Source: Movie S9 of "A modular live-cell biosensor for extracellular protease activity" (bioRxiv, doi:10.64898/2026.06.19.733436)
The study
The authors build genetically encoded sensors for proteases acting outside the cell. Each is a membrane-spanning protein with mEGFP on its extracellular part, FusionRed (FR) on its intracellular part, and an exchangeable protease cleavage site on the extracellular side.

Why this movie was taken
It tests sensors carrying sites for different soluble proteases. Living HEK293T cells were filmed by spinning-disk confocal microscopy. Four rows, top to bottom, each sensor with its matching recombinant protease: TEV-site with TEV protease (20 U), EK-site with enterokinase (32 U), FXa-site with Factor Xa (1 µg), MMP-9-site with MMP-9 (about 28 U). Columns: overlay (mEGFP cyan, FR magenta, going by the label colours), mEGFP alone, FR alone. Protease is added at time 0. The printed clock starts at -15 min in the top row and -10 min in the MMP-9 row, which runs to 150 min; the upper three rows are black by the last frame, apparently because those recordings are shorter. The frame interval is not stated. Scale bars 10 µm.

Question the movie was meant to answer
Does the distribution of mEGFP and FR in the cells change after protease is added, and if so where, when, and does it differ between the four sensors?

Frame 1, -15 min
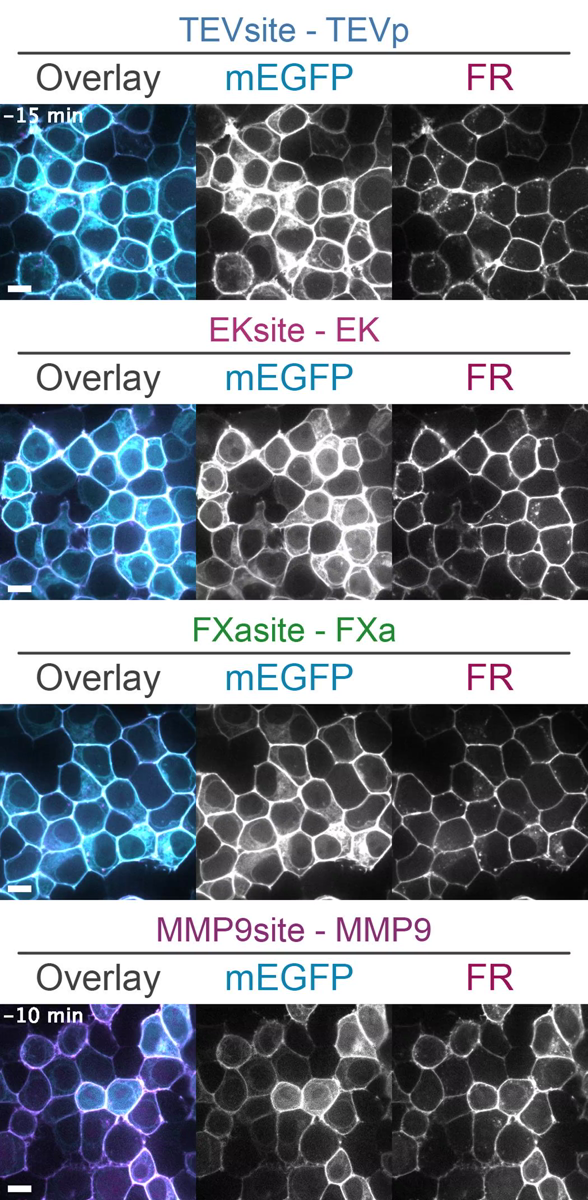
The HEK293T cells carry a membrane-spanning sensor with mEGFP outside and FusionRed (FR) inside, linked through an exchangeable extracellular protease site. Such proteins are normally made in the ER and exported through the Golgi to the plasma membrane, where only the outer part meets soluble protease. The study's other movies describe this sensor family as depending on a second cut by γ-secretase, like neuregulin-1, whose γ-secretase-freed intracellular domain goes to the nucleus (PMC11502234). Shedding of mEGFP should therefore be followed by release of the FR tail. Protease has not yet been added, so this is the baseline.

Most sensor at the surface appears intact: in the TEV, EK and FXa rows, mEGFP and FR trace the same cell borders, brightest where neighbours touch and two membranes lie together. Many cells also hold mEGFP around the nucleus and in the cytoplasm, where FR is weak. This is probably newly made sensor in the ER whose FR has not yet matured, a pool that added protease should not reach. Scattered FR puncta are probably endosomes or lysosomes, where acidity would dim mEGFP more than FR.

Expression varies from cell to cell. In the MMP-9 row many borders are relatively rich in FR. Untreated recordings of one TEV sensor differ from each other in the same way, so acquisition or display scaling is a likelier cause than cleavage by the cells' own proteases.

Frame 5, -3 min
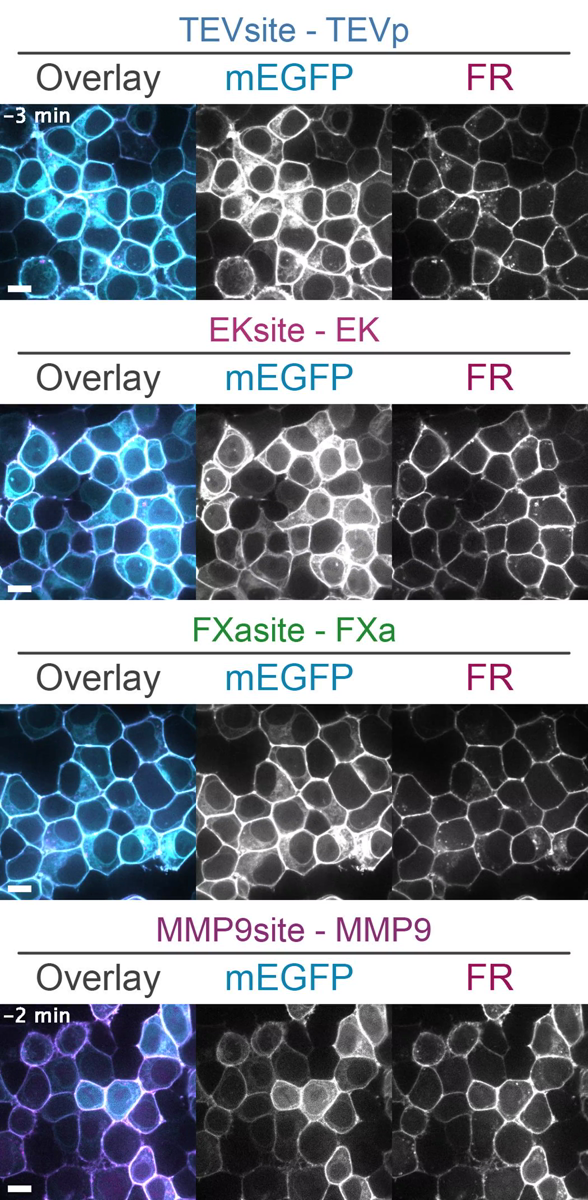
The sensor stays in a steady state, with no sign of cleavage before protease arrives. Over 12 minutes (8 in the MMP-9 row), mEGFP and FR keep marking the same cell borders at similar relative strength, and the perinuclear mEGFP pool persists. Sensor delivery and endocytosis are therefore either balanced or slow on this timescale. Neither imaging nor the cells' own proteases strip mEGFP visibly, so a later selective loss from the borders could be attributed to the added enzyme.

The cells are still active: neighbours adjust their shapes and contacts, notably around the gap in the EK row, and FR puncta change position, as expected of trafficking endosomes or lysosomes, though some may simply move through the optical section.

In the MMP-9 row, the FR-rich borders show no clear further shift. That argues against rapid net cleavage by endogenous proteases, but slow cutting balanced by new sensor, or display scaling, remains possible.

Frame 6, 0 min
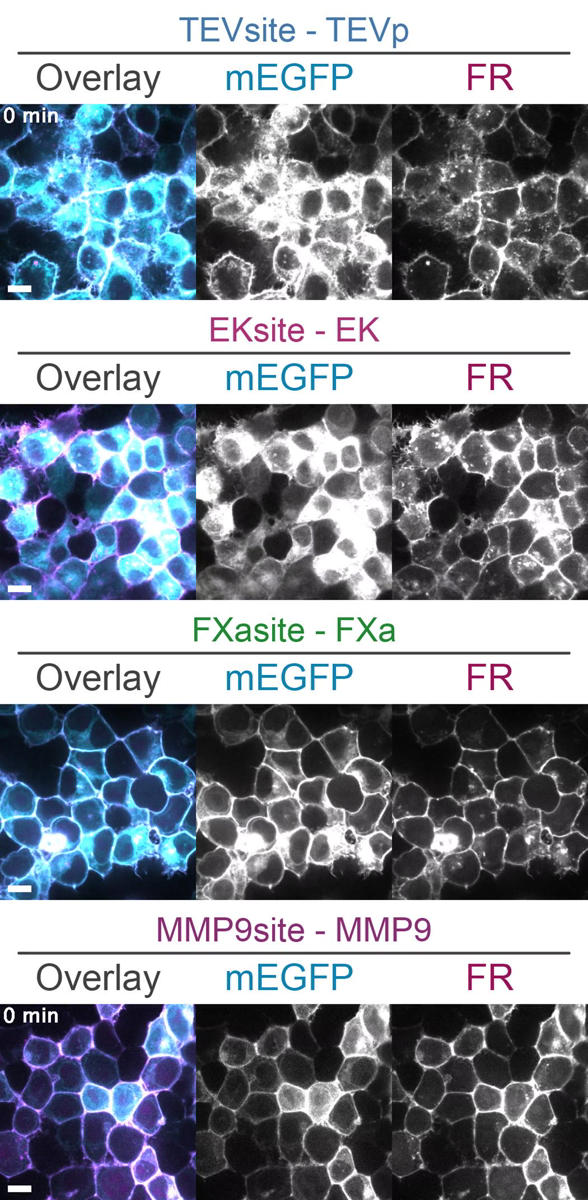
The EK sensor is probably starting to lose mEGFP where enterokinase can reach it most easily. At the colony's free edge, the thin protrusions are now rich in FR and poor in mEGFP, whereas the packed cells inside keep strong mEGFP. This pattern fits cutting at medium-exposed membrane, with slower enzyme entry into tight contacts. It rests on one frame, and those edges already leaned slightly toward FR.

In the TEV row, similar fringes of filopodia or retraction fibres still carry both mEGFP and FR, so cleavage is not yet evident. The fringes' abrupt appearance in both rows probably reflects a focal shift toward the cell base when enzyme was added, rather than sudden protrusion, so changes in overall brightness there are not informative.

FXa and MMP-9 sensors keep their border patterns. One FXa cell brightens in both mEGFP and FR, perhaps by rounding up or overlapping a neighbour, which is not the selective mEGFP loss expected from cleavage.

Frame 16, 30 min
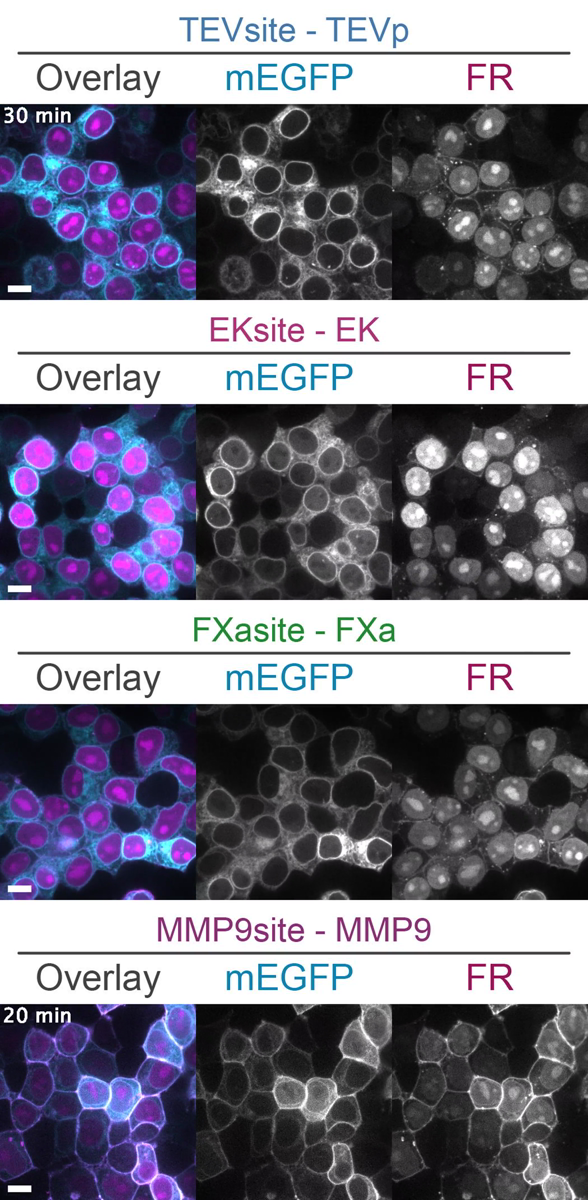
Protease cutting outside the cell is now releasing FR inside it. Faint nuclear FR, already marking nucleolus-like bodies, appears in EK and FXa cells by 3 min and clearly in TEV cells by about 6 min. Nuclei dominate by 12-21 min, EK first, and FR borders are thin or gone by 30 min. In companion recordings of the TEV sensor, γ-secretase inhibitors leave FR at the borders after mEGFP has gone. That intramembrane protease therefore probably frees the tail here too, and an engineered nuclear localization signal (NLS) would carry it into the nucleus. EK cells support this order, losing border mEGFP while their FR borders are still sharp.

Most mEGFP left in these rows lies in reticular cytoplasm and around nuclei, fitting an ER and nuclear-envelope pool the enzyme cannot reach. Border mEGFP has probably been shed into the medium.

MMP-9 cells respond more slowly. Nuclear FR is faint from about 8-10 min and still modest at 20 min, while both markers outline the cells, although borders of weak expressers have already faded by roughly a quarter to a third. Slower cutting is likely, but unmatched enzyme activities prevent ranking the sites.

The bright FXa cell seen at enzyme addition dims to a blur, probably leaving the optical section.

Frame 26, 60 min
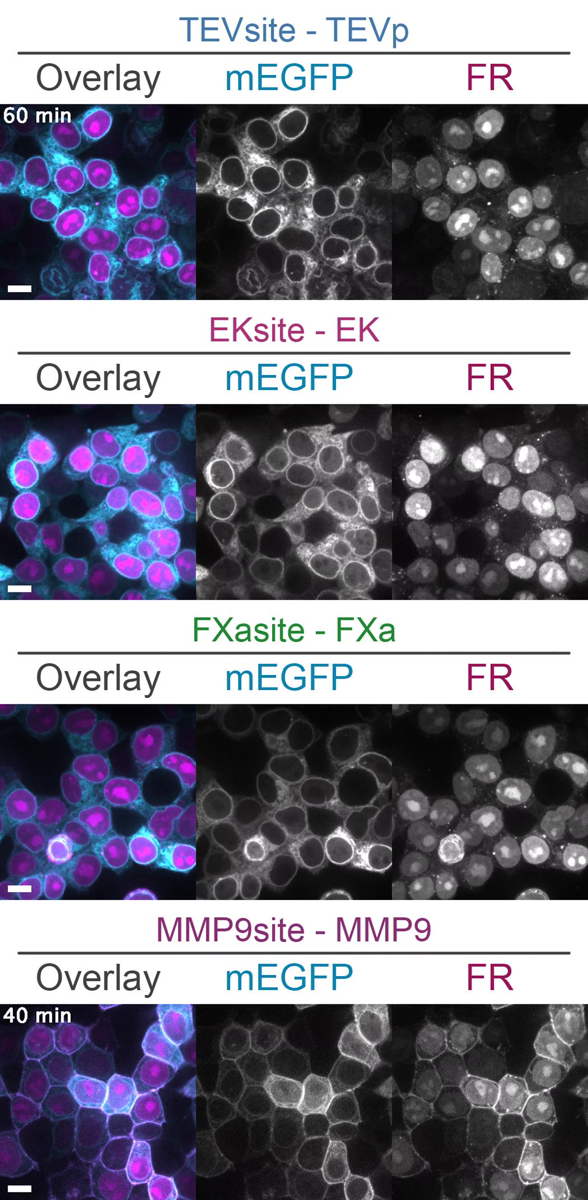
In the TEV, EK and FXa cells the response has levelled off, probably because most of the surface sensor has already been cut; the last thin FR outlines in TEV cells fade in this interval. FR stays in nuclei and nucleolus-like bodies, steady over 30 minutes in TEV and FXa cells but about a tenth lower in EK cells, so loss of the freed tail may be starting where release finished first. mEGFP persists in reticular ER and nuclear envelopes, yet the borders do not refill. Newly exported sensor is therefore probably cut on arrival. In a companion recording, borders of TEV-sensor cells refilled over several hours after the enzyme was washed out, which fits continued export. Scattered FR puncta remain, probably endosomal or lysosomal.

MMP-9 cells are still converting. Between 20 and 40 min, FR rises in many nuclei and nucleolus-like spots become clearer, while both markers fade further at the borders but still outline them. That fits slow cutting from a large surface reserve.

The bright FXa cell comes back into view from about 45 min as a compact cell, with a strong mEGFP rim around an FR-containing core and a second FR outline outside it. This looks like a small rounded cell, its nucleus still enclosed by an envelope, moving through the optical section. Neighbours do not follow, so it is not the sensor response.

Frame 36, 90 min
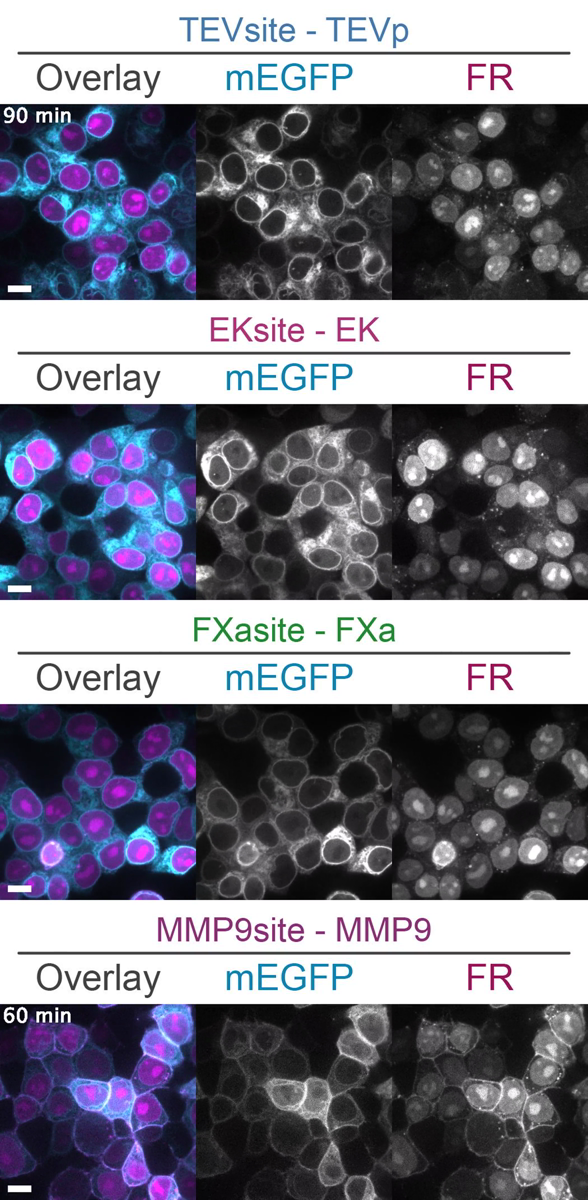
The TEV, EK and FXa cells remain in the converted state: FR stays nuclear and the borders do not recover either marker. Meanwhile mEGFP holds or strengthens in the reticular cytoplasm and nuclear envelopes, most clearly in EK cells. Sensor synthesis probably continues, with new molecules cut once exported, although a focal shift could also contribute. Nuclear FR falls by roughly a tenth in all three rows, so slow turnover of the freed tail now seems likely. Bleaching could add to it, but FR did not fade over a similar time in untreated cells of a companion recording, although new sensor could mask bleaching there.

MMP-9 cells move further along the same path between 40 and 60 min. Nuclei and nucleolus-like spots stand out more against the cytoplasm, while border mEGFP fades in many weakly expressing cells. The strongest expressers still keep both markers at their contacts, consistent with a larger uncut reserve or slower enzyme access there.

The compact FXa cell looks smaller and fills with FR inside a dimmer mEGFP rim. The rim resembles a nuclear envelope and persists through the interval, which argues against mitosis, when that envelope breaks down. A changing section through a rounded cell, or nuclear condensation in a dying one, could explain the change.

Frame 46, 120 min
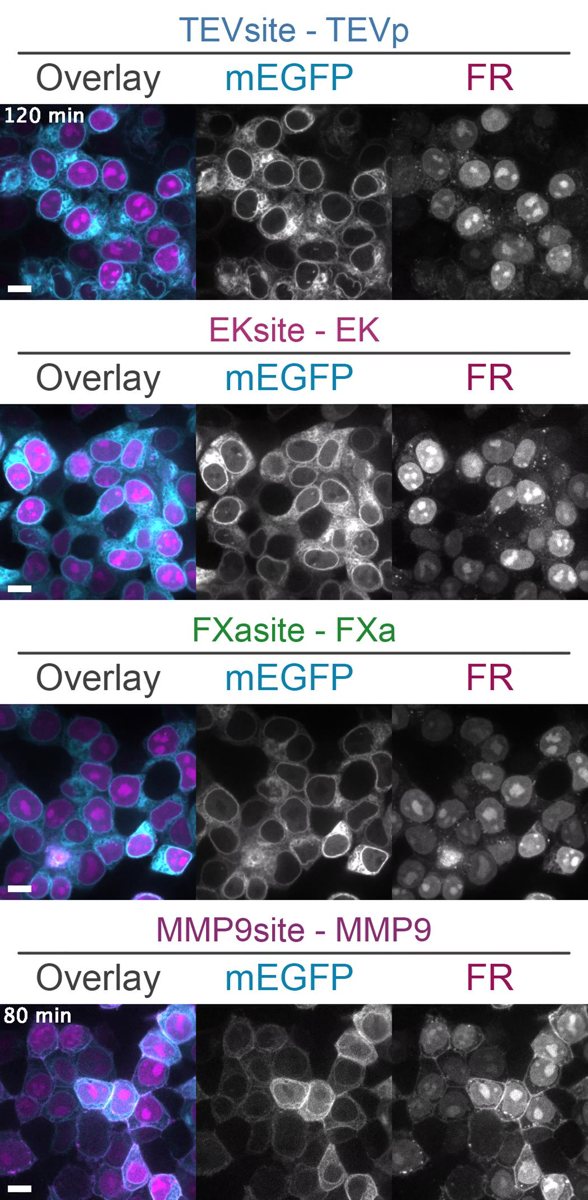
The TEV, EK and FXa sensors stay converted: nuclear FR, with its nucleolus-like spots, persists, and mEGFP remains in reticular ER and nuclear envelopes without refilling the borders. Nuclear FR keeps slipping in all three rows, by about a tenth, which fits slow loss of the freed tail with little new release to replace it, though bleaching and nuclei shifting in focus may contribute. Cells still reshape and nuclei change position, so the converted cells are not generally failing.

MMP-9 cells level off between 60 and 80 min. FR in their nuclei, after its earlier rise, hardly changes, and mEGFP at the borders of both weak and strong expressers stays close to its reduced level. The shared contact of the strong pair remains outlined, and FR still marks many borders. Release of the tail now seems roughly matched by its loss, either because the enzyme has weakened or because new sensor arrives about as fast as it is cut.

The compact FXa cell's mEGFP rim comes and goes: weak near 100 min, lost at 108, back at 114 and blurred again at 120, while its FR turns from compact to mottled and back. Such reversals fit a small cell shifting in depth better than breakdown or division, and no daughters appear.

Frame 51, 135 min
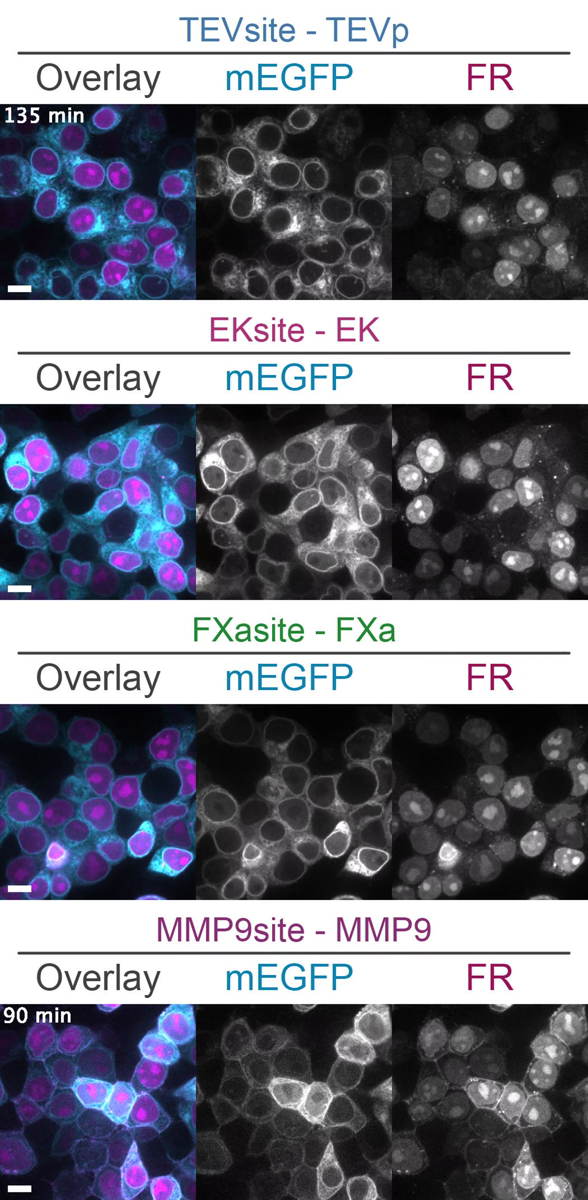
The sensors stay converted in the TEV, EK and FXa cells: FR remains in nuclei and nucleolus-like bodies, while mEGFP outlines the ER and nuclear envelopes without refilling the cell borders. Nuclear FR dims a little further in all three rows and now stands roughly a fifth to a third below its 30 min level, which fits slow loss of the freed tail outpacing new release, though bleaching or focus could add to it. EK nuclei bend and shift within intact mEGFP envelopes, so the cells remain mobile.

MMP-9 cells change little between 80 and 90 min. Their nuclei stay FR-rich and FR still marks many borders. mEGFP brightens by about a quarter in one step between 86 and 88 min, equally in weak and strong expressers and without any change in FR. That is an illumination or display change, not sensor returning to the membrane, so neither new shedding nor refilling is evident.

The compact FXa cell shows its mEGFP rim again around a small, FR-filled nucleus. The returning rim supports a small, intact cell moving through the optical section. It may be unhealthy, but neither division nor breakdown is seen.

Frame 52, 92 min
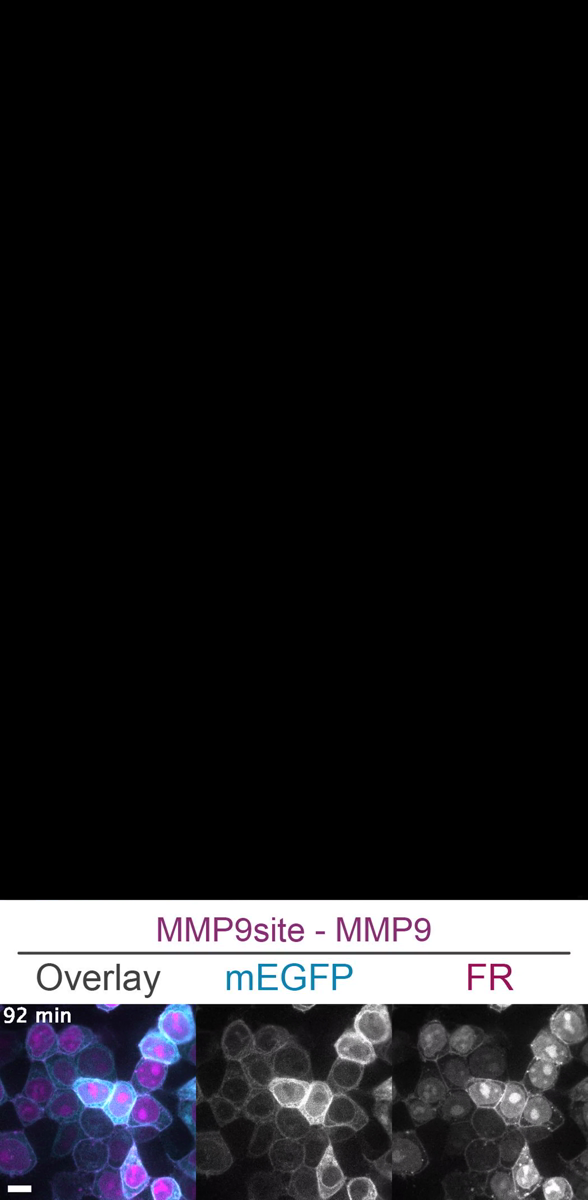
The MMP-9 sensor cells stay partly converted and do not visibly change over these two minutes. FR fills their nuclei and nucleolus-like bodies, yet both markers still trace many borders, most strongly at the contacts between high expressers. At 92 min after enzyme addition, uncut sensor therefore probably remains at the surface. The TEV, EK and FXa cells had lost nearly all their border signal by 30 min. Slower cutting by MMP-9 remains the simplest explanation, although enzyme dose or activation state could also limit it.

mEGFP in the strong expressers holds the level it reached after the uniform brightening at 86-88 min, with cell outlines and nuclei still in place. A steady level after a single step again points to illumination or display rather than sensor refilling the membrane, and there is no sign of new shedding.

The other three recordings have ended, so the later fate of their nuclear FR and of the compact FXa cell stays unresolved.

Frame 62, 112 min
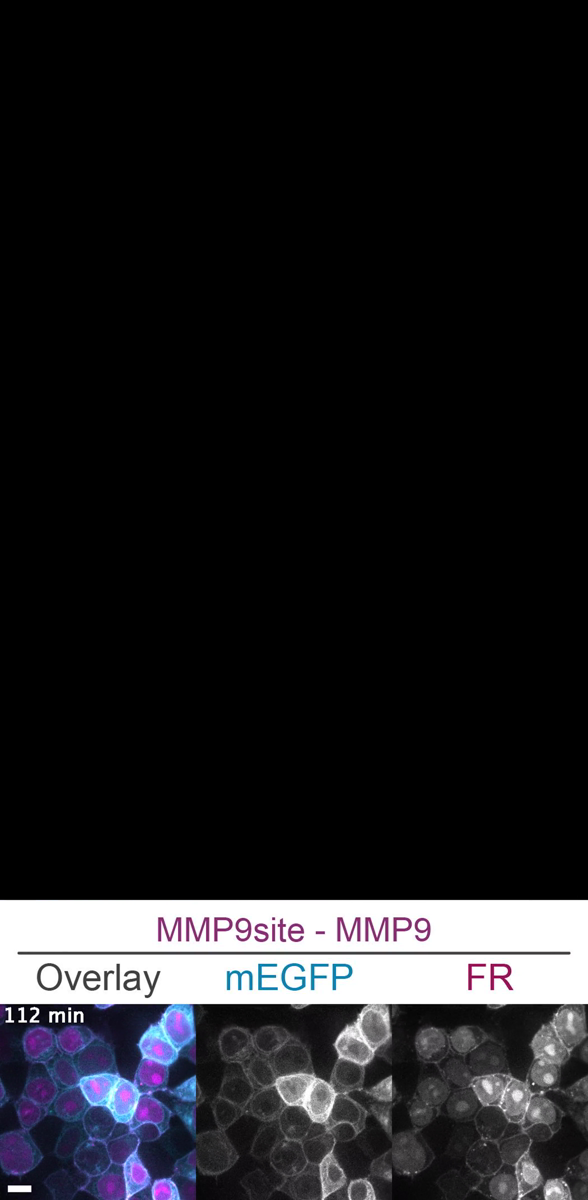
The MMP-9 cells remain close to a balance, with release of the FR tail no longer outpacing its loss. Between 92 and 112 min, FR stays concentrated in nuclei and nucleolus-like bodies but rises no further, and several nuclei end slightly dimmer. Slow turnover of the freed tail could explain this, as could bleaching or nuclei moving through the optical section: nucleolus-like spots change position and number in one cell between the strong expressers.

mEGFP still outlines contacts and fills the perinuclear cytoplasm of the strong expressers, and creeps up by several percent rather than declining. Surface sensor therefore probably persists because delivery roughly matches cutting, or because MMP-9 has lost activity or cannot reach some of it. A small rise in mEGFP suits continued synthesis, but these images cannot separate those options.

FR puncta near the strong expressers' borders are clearer, possibly endosomes carrying sensor or cut stubs. The cells remain intact and keep adjusting their shapes.

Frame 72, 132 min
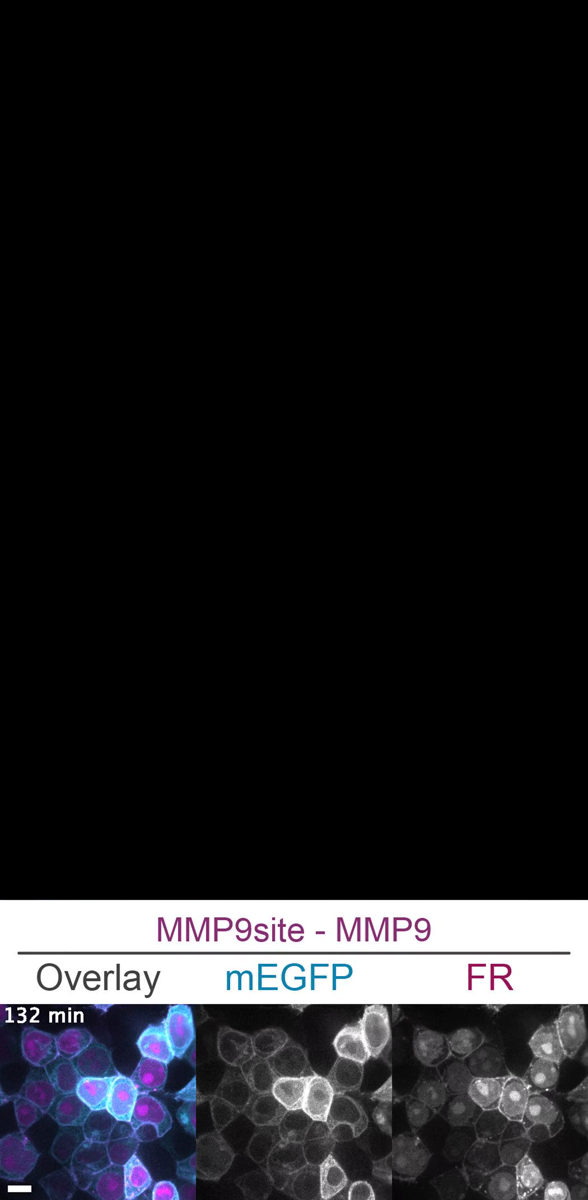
The MMP-9 cells hold the near-balance reached earlier, with no new wave of tail release. FR remains concentrated in nuclei and nucleolus-like bodies and does not rise further. Several nuclei, in strong as well as weak expressers, end slightly dimmer, consistent with slow turnover of freed tail that is no longer fully replaced, although bleaching or focus could do the same.

Sensor still outlines the cells. The strongest expressers keep mEGFP and FR at their shared contact, with mEGFP varying from moment to moment but showing no lasting decline. Weak expressers also keep thin mEGFP borders, a little clearer than at 112 min. Persistence in both groups means high expression or sheltered contacts alone need not explain the uncut pool. Falling MMP-9 activity, or export keeping pace with cutting, would suit both.

Nucleolus-like spots change shape and neighbours shift slightly while the cells stay intact, so the plateau is not explained by widespread cell death.

